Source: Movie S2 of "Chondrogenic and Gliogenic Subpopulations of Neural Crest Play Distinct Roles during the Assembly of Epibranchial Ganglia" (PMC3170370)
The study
The epibranchial ganglia (facial, glossopharyngeal and vagal) are groups of sensory neurons whose precursors come from placodes, thickened patches of embryonic ectoderm. The authors use zebrafish mutants and morphants with altered neural crest populations (cartilage-forming or glia-forming) to ask what each population does in the development of these ganglia.

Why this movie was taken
It is the wild-type reference for a matching movie of a prdm1a mutant. A living, sedated wild-type embryo carrying TgBAC(neuroD:EGFP)nl1 is filmed in the region of the otic vesicle. EGFP, shown here in greyscale, marks developing cranial ganglia. Single panel; each frame is a projection of a confocal z-stack, taken every 8.4 min for about 15 h; the printed clock runs from 31.00 to 45.84 hpf (hours post-fertilization). Some frames are repeats. Printed labels: F = facial, G = glossopharyngeal, V = vagal ganglia. Scale bar 50 µm.

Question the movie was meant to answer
In a wild-type embryo, where do EGFP-positive cells appear around the otic vesicle, do they move, and how does the arrangement and shape of the labelled groups change over time?

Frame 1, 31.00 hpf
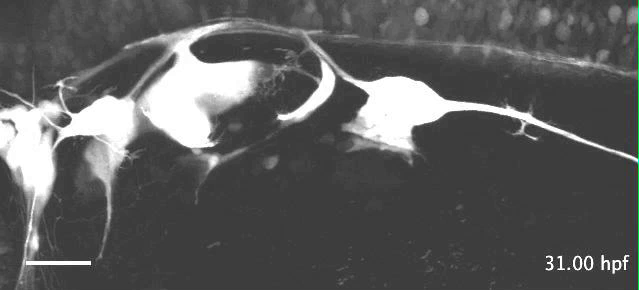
The reporter shows neuroD-expressing sensory neurons and precursors, with EGFP filling their axons and outlining ganglia and nerves. Epibranchial neurons arise in ectodermal placodes above the pharyngeal arches: precursors switch on neurogenic genes such as neuroD, leave the epithelium and gather into ganglia. Their axons then run peripherally to the arches and viscera and centrally to the hindbrain. Neural crest cells, unlabelled here, share this territory; this wild-type sequence provides the baseline for asking what they contribute.

At 31 hpf, older neighbours are well advanced while the epibranchial groups look immature. By position, the saturated mass beside the otic vesicle is probably the statoacoustic ganglion, with fine branches toward the ear epithelium. The large ganglion behind the ear is probably the posterior lateral line ganglion, which already sends its nerve tailward and a central root to the hindbrain.

Ventral to these, a dimmer group in front of the ear, with a process descending toward the arches, is probably facial. The small cluster beneath the ear is probably glossopharyngeal: a thin strand links it up behind the vesicle, and a short process points ventrally. Farther back, only a few faint, separate cells and a fringe below the lateral line ganglion mark the likely vagal region. Weak EGFP there fits recent reporter onset, though depth could also dim it.

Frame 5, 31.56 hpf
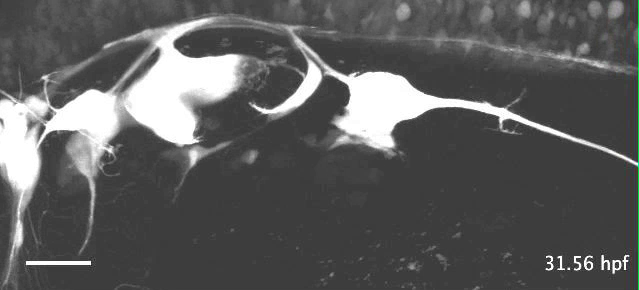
The fastest activity in this half hour is axon exploration by already differentiated neurons; the epibranchial groups themselves barely change. Next to the presumed facial ganglion, fine endings of a neurite lying across it, probably from the neighbouring anterior lateral line ganglion, lengthen and curl into widening loops. This fits growth-cone filopodia or terminal branches sampling the surrounding tissue. Behind the ear, the thick curved bundle now tapers into a slender tip reaching farther forward, by very roughly 10 µm. Along the posterior lateral line nerve, a branch point extends a longer dorsal twig. Actin-driven protrusion with microtubule advance probably underlies this outgrowth.

The facial group keeps a similar descending process, and the glossopharyngeal group and the lone cell behind it keep their spacing. All labelled structures shift forward together, so whole-embryo growth or drift, not cell migration, explains that movement. The vagal region still shows only dim cells, with no convincing gain.

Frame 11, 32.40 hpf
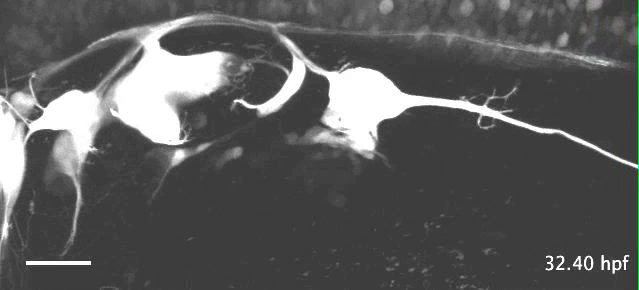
Neurite exploration now splits into withdrawal and elaboration. The wide loops beside the presumed facial ganglion collapse within about 20-25 min and end as short stubs, so they were transient probes rather than stable branches. Along the posterior lateral line nerve, the side branch instead gains forked dorsal twigs and a small ventral loop. This resembles an arbor being built by repeated extension and selective retention, probably where contacts stabilize the cytoskeleton. The curved bundle behind the ear has a hooked tip but makes no clear net advance relative to its own base.

The vagal region now shows its first convincing change, and it is mainly cells lighting up. An isolated low cell, roughly 30 µm below the fringe, rises steadily above background from about 31.8 hpf while holding its depth. A second weak cell, nearer the rear of the ganglion's underside, meets that underside by 32.40. The fringe's leading cell brightens and joins the fringe, but it keeps its place relative to the ganglion once shared drift is discounted. Rising EGFP in newly committed precursors therefore explains these changes better than forward migration. The presumed glossopharyngeal group stays small, with the nearby lone cell elongating slightly but still separate.

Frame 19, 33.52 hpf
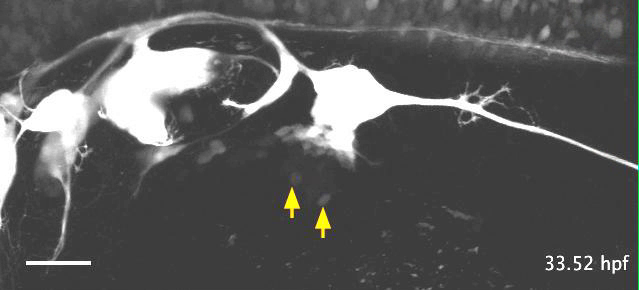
New vagal precursors are probably switching on neuroD in the ectoderm well below the existing fringe. The authors' arrows pick out two isolated, weakly EGFP-positive cells. The rear one, already faintly visible at 32.40 hpf, has roughly doubled its signal above background and become elongated. The front one emerges later, from about 33.0. The rear cell keeps its distance from the posterior lateral line ganglion as the embryo drifts forward, so it shows no migration of its own yet. Gradual EGFP build-up in place fits recent reporter onset in an epibranchial placode, though movement into better focus could contribute.

The fringe cells brighten and become easier to separate, but their front edge still makes no relative advance, which again favours brightening over forward movement. The lone patch behind the presumed glossopharyngeal group becomes two-lobed at unchanged spacing: division, or a neighbour switching on EGFP.

Neurite loops re-form beside the facial group, showing renewed exploration after the earlier collapse. The lateral line arbor adds a fine tailward branch, and a separate small twig sprouts from the nerve just beyond it at about 33.4.

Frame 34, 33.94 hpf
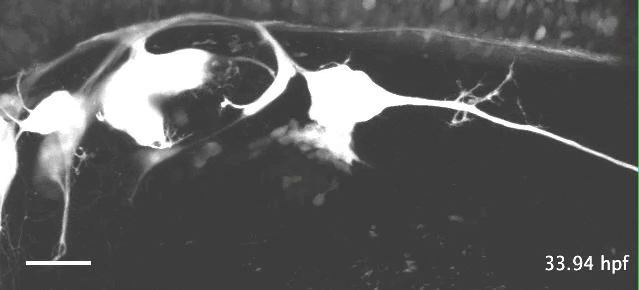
A low-lying vagal precursor now appears to reach toward the ganglion without yet moving. The rear cell of the previously marked pair keeps its place and brightens only slightly, but from about 33.7 hpf a faint strand runs from it up and back toward the underside of the lateral line ganglion, with a brighter far end. This could be a process of the cell or a dim neighbour starting to express neuroD. The distance from the cell body to the ganglion hardly changes beyond the shared forward drift, so there is no migration of the body yet. The front cell cannot be judged because compression residue from the removed arrow overlies it.

Weakly labelled cells ahead of the fringe become slightly more distinct, again without a clear relative advance of the leading cell, suggesting that more of the vagal group is turning on neuroD.

Differentiated neurites remodel faster. The lateral line arbor's dorsal branch lengthens by roughly 15 µm and its fine tailward branch withdraws, while the separate twig farther along the nerve stands up as a short, straight sprout. Fine twigs fan out beneath the presumed statoacoustic ganglion, and the thin process behind the fringe shortens to a spike.

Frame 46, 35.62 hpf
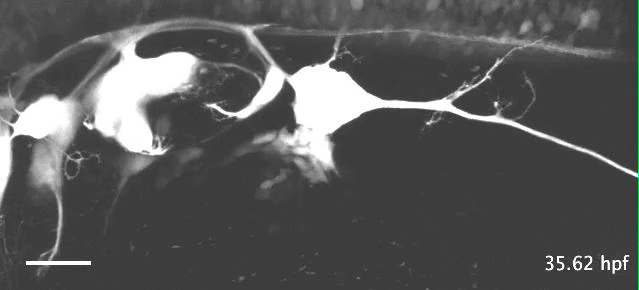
A low-lying vagal precursor has now moved into the ganglion. The rear cell of the marked pair shifts up and back, covers very roughly 20 µm, mostly between about 34.2 and 34.8 hpf, and merges with the ventral tip of the labelled mass by 35.06. The cell body takes over the track of the strand seen earlier, so that strand was probably a leading process, and my in-place reading holds only until about 34.2 hpf. Cytoskeletal forces probably pull the cell body along it; whether neural crest guides the route cannot be seen here.

The front cell stays separate, but stretches into a brighter two-lobed shape slanting toward the ganglion, perhaps preparing to follow or joined by a neighbour. The fringe and the ganglion's lower end brighten, consistent with recruitment plus EGFP build-up.

Meanwhile the lateral line nerve's dorsal branch lengthens and loses side twigs, a second branch arches up farther tailward, and the lateral line ganglion extends a new dorsal process.

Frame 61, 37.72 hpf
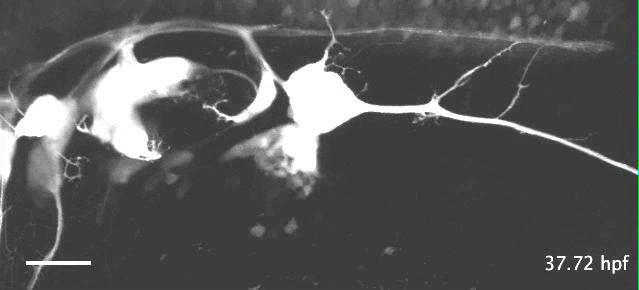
The vagal ganglion keeps recruiting while new precursors appear still farther ventrally. The previously separate front cell, with its neighbour, touches the underside of the labelled mass at about 35.9-36.0 hpf and lies within it by 36.3. A dimmer cell trailing below stretches up toward the mass at 36.6 and can no longer be told apart by about 36.9. This supports the earlier suggestion that it would follow the rear cell, though individual identities blur at contact. The lower edge becomes a looped cluster of rounded cells, while the region above saturates into a thick column, consistent with packing plus EGFP accumulation.

Well below, two weak cells about 25 µm apart are detectable by 35.8-36.0, and a third, fainter one lies between them from about 37.4. The first two brighten several-fold at a nearly constant depth, so this is probably in-place neuroD onset in more ventral placodal ectoderm, before any visible migration.

A smaller group also begins to form just behind the presumed glossopharyngeal group, which itself stays compact above its ventral process. Around the lone patch there, two or three further weak cells are distinct by 36.9, probably new precursors at another epibranchial site.

The facial process loses its forked ending and extends out of view. The second lateral line branch straightens and reaches the dorsal tract's level by 36.60, and the ganglion's dorsal process extends beyond that tract, both suggesting selective stabilization.

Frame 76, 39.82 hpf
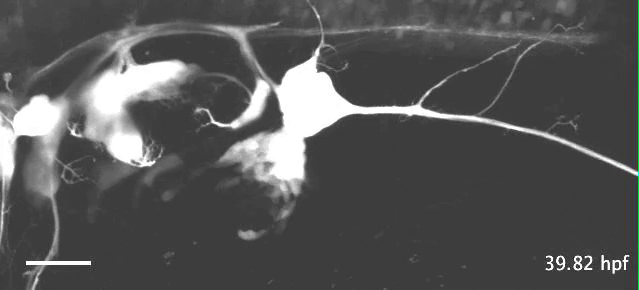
The vagal group is now drawing in its most ventral precursors, and they form a chain rather than moving as isolated cells. The rear cell of the low pair stretches from about 38.4 hpf, points upward by 38.84, and by 39.82 lies in a curved string of weakly labelled cells that meets the ganglion's lower end. The front cell elongates but barely moves relative to the ganglion once shared drift is discounted. The third, fainter cell between them brightens throughout and slants up beside the rear cell by about 38.8, so new neuroD onset in a neighbour probably builds part of the chain alongside migration. Cell contacts or a neural crest-lined path could guide it, but neither is visible. Above, the fringe brightens and its gaps narrow, fitting accumulation and packing.

A second, smaller gathering takes place just behind the compact presumed glossopharyngeal group. One of the weak cells below the patch there rises and joins the patch by about 39.4-39.8, while another beneath it brightens but stays apart.

The lateral line nerve's second branch passes the dorsal tract's level and forks into fine tailward endings, while a third twig sprouts farther tailward from about 38.8 and forks by 39.82. The first branch persists, which supports selective stabilization.

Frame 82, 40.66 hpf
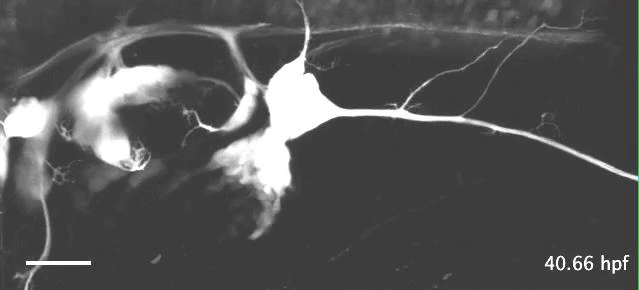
The most ventral vagal precursors are now being pulled into line with the ganglion. At 39.82 hpf the front cell of the low pair still lay crosswise at the free end of the curved string. Between about 40.1 and 40.5 it turns and tilts upward, and by 40.66 it forms the tip of a compact, tapering tail beneath the ganglion. Discounting shared forward drift, that end shifts back toward the ganglion by very roughly 15-20 µm, so the cell that had barely moved now follows its partner. Cohesive cells shortening and straightening the chain could explain this, as could each cell crawling along a shared path; no labelled guide distinguishes them. Gaps also fill within the tail, so EGFP build-up probably adds to its solid look.

The fringe seems to recruit from in front in the same way. The weak cell that stayed apart below the small forward patch extends a streak up and back to the fringe's leading edge at 40.1-40.4, and by 40.66 only the streak remains, which suggests the cell is being drawn in. The presumed glossopharyngeal group is faint but still compact.

The bundle behind the ear grows a second, ventrally directed twig at its tip, while the newest lateral line twig curls into a loop without lengthening, so its stability is undecided.

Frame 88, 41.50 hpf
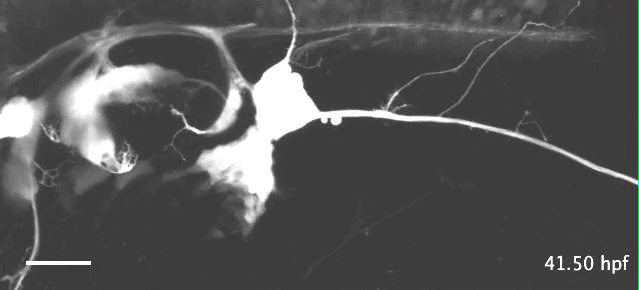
The vagal group finishes drawing in its tail and then consolidates. The labelled cell at the tail's tip pulls up by roughly 10 µm by 41.2 hpf, leaving only dim signal at the tail's former reach, and saturated signal then spreads down through its rounded cells. This fits continued gathering followed by EGFP build-up and tighter packing. The streak at the front of the fringe thickens into a cell attached to its leading edge. In front of the tail, dim cells become visible from about 40.9 and persist, so more ventral precursors are probably switching on neuroD, although rising residual signal or focus could contribute.

The abrupt event is where the lateral line nerve leaves its ganglion. The underside swells by about 41.1-41.2, then resolves by 41.36 into two unequal, smooth, round bodies roughly 5 and 8 µm across. A dying neuron breaking into blebs is a plausible cause; division or focal axon swelling remains possible. At the same time, the upper end of the curved bundle behind the ear turns narrow and granular, perhaps from local fragmentation. All tissue also shifts forward by about 4 µm between 41.22 and 41.36, but the swelling began before that jump.

The newest lateral line twig exchanges its loop for two straighter, meeting processes, while the second branch's tip extends farther dorsally.

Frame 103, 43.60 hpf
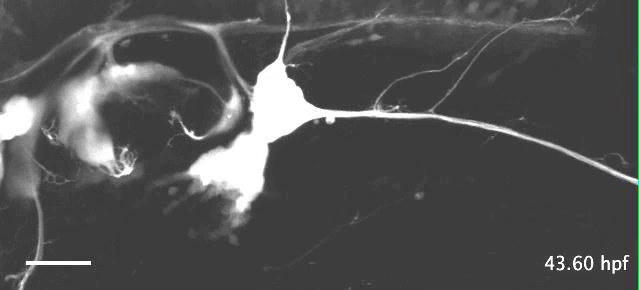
The vagal group is still growing by local addition: its established cells condense while new precursors appear at its ventral edge. A cell at the tail's tip brightens from about 42.1 hpf and is continuous with the saturated mass by 43.3. Below it a dim, rounded cell becomes distinct from about 42.5, and an elongated dim cell in front of the tail tilts toward the tip. More weak cells between tail and fringe brighten and stretch toward the fringe. Together these support new neuroD onset followed by short-range gathering, while the front edge advances only with embryo drift. The presumed glossopharyngeal group fades as the statoacoustic ganglion above it also dims, so greater depth or light loss could explain its weakness.

The round bodies beneath the lateral line nerve neither grow nor move off. The smaller dims and the larger shrinks slightly, which makes division less likely than death remnants or shed swellings. The curved bundle does lose its upper end: a round fragment separates there at about 42.1-42.6 and fades by 43, leaving a shorter, tapered bundle. A similar bleb on the facing side of the lateral line ganglion comes and goes between about 41.7 and 43.2. Several neurites or neurons therefore probably fragmented together. The bundle's ventral twig loses a fork and shortens.

The newest lateral line twig collapses to stubs while another sprouts farther tailward, whereas the older two persist and the second's terminal fork spreads along the dorsal tract, as selective stabilization predicts.

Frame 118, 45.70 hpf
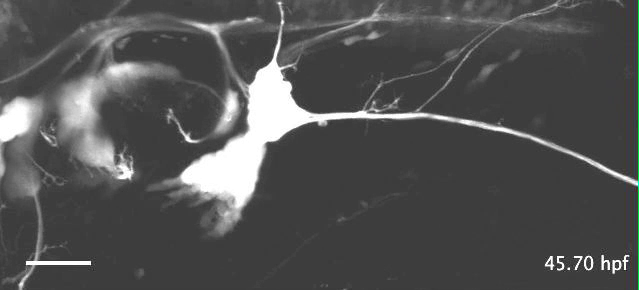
The vagal group is still growing by addition at its ventral edge, where new cells now form a continuous cap. The separate dim cells below the tail join its tip by about 44.3 hpf. By 45.0 weak signal has filled the space in front of it, and packed round cell outlines persist to 45.70. Short-range gathering plus neuroD onset in neighbours probably combine here. The forward fringe sharpens into parallel, tapered cells pointing toward the ear, and the weak cells below it become part of that array. Its reach changes little beyond drift, so brightening, elongation and local joining explain it better than advance. The presumed glossopharyngeal group and the small patch behind it are now too faint and too close beneath the ear ganglion for their arrangement to be judged.

Spindle-shaped cells between the lateral line nerve and the dorsal tract become clearly labelled, brightening in place; their identity is uncertain. The smaller body beneath the lateral line nerve is gone by 44.7 and the larger shrinks, favouring cleared remnants over division.

The most tailward twig collapses to a trace, whereas the two older branches persist and run together over a longer stretch, probably adhering. Twigs at the first branch's base spread into an arbor, and the presumed facial process sprouts a forked collateral, so differentiated axons keep elaborating while the vagal group recruits.

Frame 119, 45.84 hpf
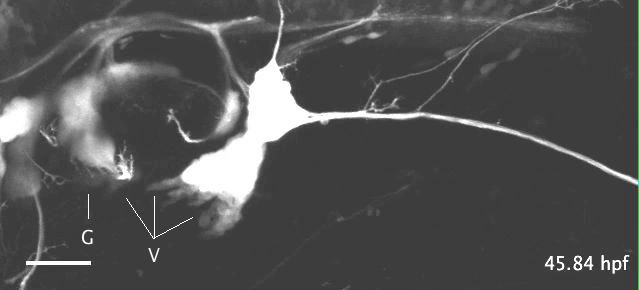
The vagal group does not visibly reorganise in these last 8 minutes. Its saturated core, tapered forward fringe and dim ventral cap keep their arrangement, as expected if gathering takes tens of minutes to hours. Only fine neurite endings beneath and behind the ear change slightly, too little to count as net growth.

The authors' labels confirm the faint group beneath the presumed statoacoustic ganglion as glossopharyngeal. They give vagal identity to the small patch just behind it, to the fringe, and to the ventral cap. The vagal territory therefore reaches far forward under the ear, and the small gathering seen behind the glossopharyngeal group was probably an anterior vagal one. Other zebrafish work describes three small vagal ganglia as well as one large one (PMC3866233), which fits.

Over the whole sequence, vagal precursors appeared below the ganglion, and some moved up into it while others brightened near its edge. This wild-type group became a dense, joined mass, with weakly labelled cells still at its margins. Unlabelled neural crest may shape that assembly, but this movie alone cannot show it.

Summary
Epibranchial sensory neurons arise in placodal ectoderm, switch on neurogenic genes such as neuroD, and gather into ganglia. At 31.00 hpf, the reporter shows the probable posterior lateral line ganglion already sending out its nerve, while the vagal region beneath it has only a fringe and a few dim cells. Two isolated vagal precursors are distinct by 33.52. The rear one extends a strand, then moves into the ganglion mostly at 34.2-34.8; the front one meets it by about 36.0-36.3. A deeper pair appears at about 35.8-36.0, with a third cell between them by 37.4; they join a chain by 39.82 and are drawn into a compact tail by 40.7-41.2. A smaller group gathers just behind the glossopharyngeal ganglion (36.9-39.8). From about 41.2 the main vagal group consolidates, and by 45.0 weakly labelled cells form a ventral cap. EGFP accumulation probably adds to its solid look. Meanwhile, differentiated neurites repeatedly extend and retract, and two lateral line branches persist. The study's companion crest-tracing movie shows crest reaching this territory before 20 hpf, but crest is unlabelled here, so its contribution cannot be judged.

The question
The movie answers well for the vagal group and partly for the others. New EGFP-positive cells appear behind and below the otic vesicle, ventral to the existing vagal fringe (32.40-33.52, 35.8-37.72), and in a small forward group beneath the ear (by 36.9). Some move up and back into the ganglion (33.94-36.3, 37.72-41.2), one forward cell appears to be drawn into the fringe (40.1-41.1), and others brighten near its edge. Scattered cells thereby become a dense, joined mass with a tapered forward fringe and dim ventral cap (41.50, 45.84). Shared forward drift, projection and saturation obscure individual cells and depth. The glossopharyngeal group is compact from the start and changes little in arrangement; it fades together with the overlying ear ganglion, so its late weakness may be optical. The labels place the small group just behind it in the vagal series. The presumed facial group changes little in arrangement and drifts toward the edge of view.

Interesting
First, vagal precursors may follow one another. A strand precedes the first cell's movement, the deeper pair enters through a chain, and a streak joins a forward cell to the fringe. This could mean leading-process traction, cell-cell contact or a shared crest path. I am moderately sure of the movement but unsure of its cause. Photoconverting single cells, with membrane and crest labels, then ablating leaders or local crest would test it.

Second, lateral line nerve side branches may be selectively stabilized. Two persist and run together after reaching the dorsal tract's level by 45.70, while others collapse. I am confident about the persistence, but not that contact causes it. Imaging labelled targets and synaptic or adhesion markers, then removing targets, would test this.

Third, round bodies appear beneath the nerve's exit at about 41.36, and within about an hour the curved bundle behind the ear sheds a round fragment and the facing side of the lateral line ganglion blebs. The smaller body is gone by 44.7 and the larger has shrunk. They could be dying-neuron remnants or shed axonal swellings; confidence in the cause is low. Live apoptosis and phagocyte reporters, with a nuclear marker, would distinguish these.

